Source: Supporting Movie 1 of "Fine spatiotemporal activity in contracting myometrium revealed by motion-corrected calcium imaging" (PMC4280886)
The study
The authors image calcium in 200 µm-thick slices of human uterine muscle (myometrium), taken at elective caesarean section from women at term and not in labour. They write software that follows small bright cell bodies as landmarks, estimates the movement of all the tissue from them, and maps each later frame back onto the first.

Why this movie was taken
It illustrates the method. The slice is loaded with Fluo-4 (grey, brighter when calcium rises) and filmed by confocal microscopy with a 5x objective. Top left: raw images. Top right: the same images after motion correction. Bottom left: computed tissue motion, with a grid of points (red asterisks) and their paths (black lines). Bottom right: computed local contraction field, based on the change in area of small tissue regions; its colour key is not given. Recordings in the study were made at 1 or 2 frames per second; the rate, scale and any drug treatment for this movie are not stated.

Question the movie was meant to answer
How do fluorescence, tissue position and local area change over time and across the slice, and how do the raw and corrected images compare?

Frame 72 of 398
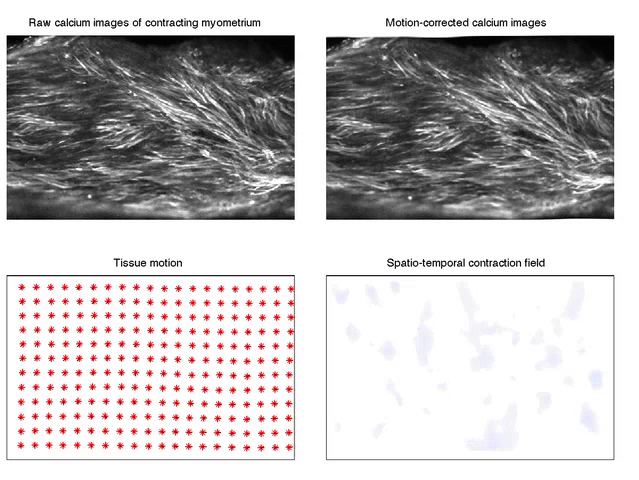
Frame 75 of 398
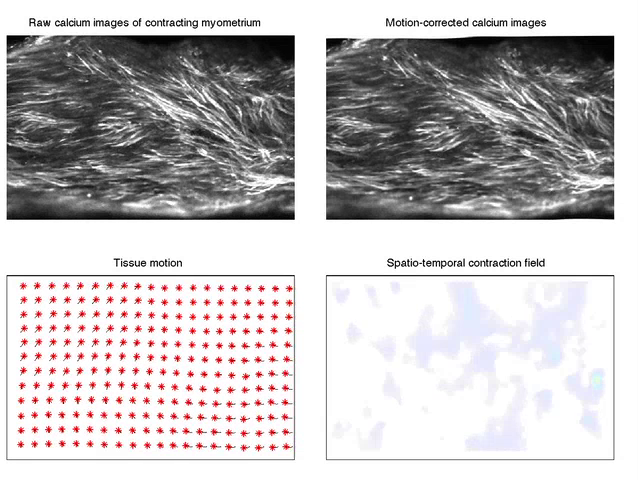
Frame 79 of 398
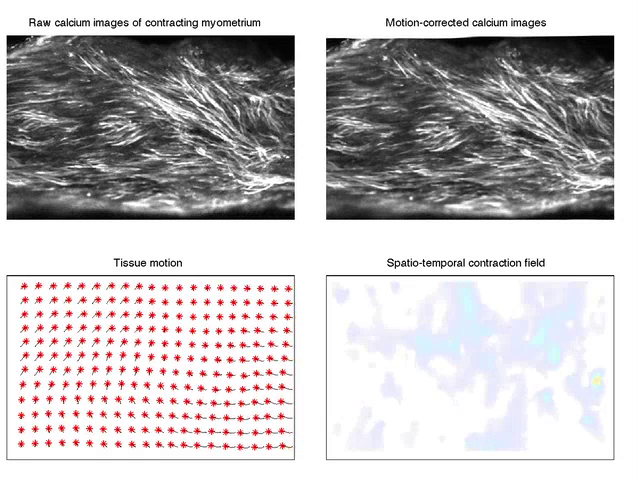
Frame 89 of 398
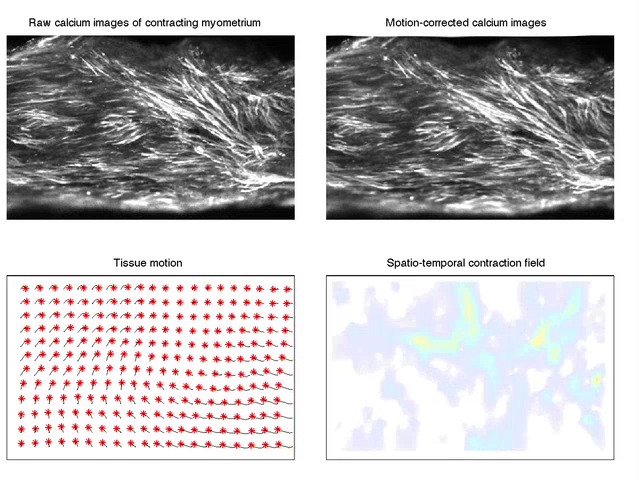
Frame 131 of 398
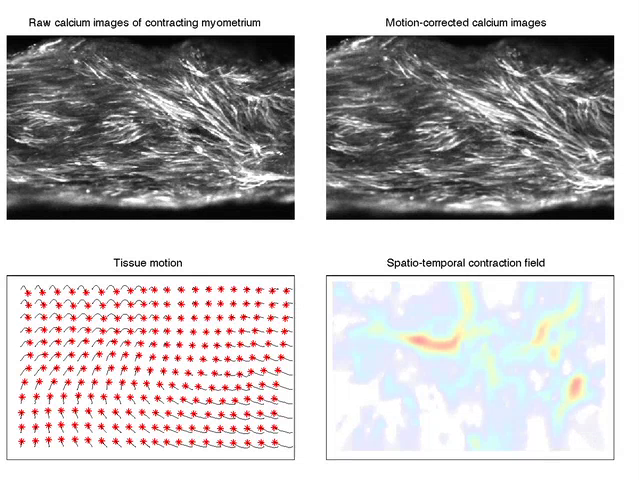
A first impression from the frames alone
Tissue changes its direction of travel while calcium is on its plateau. Frames: landmarks on the upper far side first move obliquely inward and toward the upper edge (72-80). By 89-103 they hook over and move inward and downward, drawing arches, while Fluo-4 stays bright everywhere and no region is newly recruited or drops out. A calcium rise shared by all bundles would most simply give one fixed pattern of pull that grows. Inference: differently oriented bundles, perhaps including layers above or below the focal plane, build force at different speeds after the same trigger, so the balance of pull rotates. Alternatives are a slipping or stretching attachment at the slice edge, or a slow viscoelastic response.

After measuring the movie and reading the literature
Contracting womb muscle slice turns mid-contraction
In one contraction of one slice of human womb muscle, the upper left side swings inward and up, then turns downward, because a quick swing with lengthwise shortening is followed by a slower narrowing of the slice, although calcium rises almost everywhere at once.

Depth, anchorage and a second independent contraction could not be tested, so what follows describes one contraction of one slice and leaves its physical cause open.

Tissue on the upper left of this slice of term human myometrium does not travel along one line. It moves inward and up, turns over, then moves inward and down. Upward travel peaks at 3.9 panel pixels (about 25 µm) near frame 77, returns through zero near frame 115 and ends slightly below the start; all 36 points there turn, by a median of 95 degrees. Elsewhere turns are mostly smaller: 98 of 211 points exceed 45 degrees. Raw pixels tracked by a separate method show the same path. One correction: the turn begins while calcium is completing its rise, and only the downward limb falls on the plateau.

Two motions make the shape. First the whole field swings up and rotates by about two degrees, nearly complete by frame 80; this supplies all the upward travel. The slice meanwhile shortens lengthwise, half complete at frames 76-78 in 11 of 11 full-width lines. It narrows later: full-height lines first widen slightly, then reach half their shortening at frames 97-111 in 13 of 13. Raw pixels agree, 5 of 5 and 7 of 7. Short segments are less uniform: some verticals are quick, two horizontals are slow, and five segments lengthen. Calcium reaches half-rise within one frame across regions, so staggered activation is not the reason.

The proposed cause, visible bundles of different orientation shortening at different speeds, fares poorly: shortening along local fibres has similar timing in three of four regions, and the late movement in the upper left lies mainly across visible fibres. In that region, however, the along and across half-times differ by only four frames, which weakens this argument. Fibres in other planes, thickening or tilt, slow compliance, and release at the edge or holding grid remain possible. The swing probably reflects how the slice is loaded and held; the authors mention the grid and slippage.

The paper already draws these arches (Figures 1C-D and 8B-C), calls the paths stereotyped and reports that contraction lags calcium. It does not comment on the turn, or on lengthwise against crosswise timing, in the passages read. That timing is the only possibly new element; brief searches found no equivalent. I score it low: a real motion, already plotted, mostly swing plus slow narrowing.

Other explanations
A. Visible bundles of different orientation shorten at different speeds (first reader). For: the deformation axis rotates; the diagonal bundle is half-shortened at 83, later than horizontals, though a diagonal mixes both axes. Against: fibre-direction half-times are LL 77, UR 78, LR 79, UL 84, while cross-fibre compaction is later (UL 88, UR 94, LR 128; LL undefined). In UL that is only 84 against 88, so the fibre/cross timing contrast is weak exactly where the hook is largest; there it is the size that differs (-2.6% along, -10% across). About 0.15.
B. Bundles in other planes. Untested. About 0.2.
C. Slip or anchorage. For: 250 mg grid; authors name slippage; rigid motion supplies the whole upward limb. Against as sole cause: rigid motion cannot change internal distances, and UL still turns -45 deg after its removal. Sole cause 0.1; source of the first phase 0.6 (inference).
D. Tracking or display artefact. Against: checks. Under 0.03.
E. Staggered calcium. Against: regional half-rise differs by 1 frame. About 0.03.

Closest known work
Nearest: PMC4280886 (source, opened): same slice, same arches plotted; contraction given as scalar area that lags calcium. Left as new: splitting the hook into swing plus deformation, and the later timing of vertical than horizontal shortening, in one contraction.
PMC4503816 (opened by passages): human myometrial slices, slice-edge displacement with calcium; no directional strain in those passages.
PMC4989902 (opened by passages): directional strain maps over time in lung slices with residual radial strain after relaxant; different tissue, no calcium.
PMC4195266 and PMC8164583 (search openings only): transverse expansion of shortening skeletal fascicles; layered smooth-muscle strips contracting off axis.

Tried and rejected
Tracking artefact: rejected. Whole hook as rigid slip: rejected. Staggered calcium: rejected. Movie 2 as a replicate: rejected, same contraction. A uniform rule that every part shortens lengthwise first: not upheld, exceptions in a check. Fibre angles are coarse (structure tensor on a small compressed panel); lower-left cross-fibre timing is undefined because its final strain is near zero. Depth and pinning could not be tested.

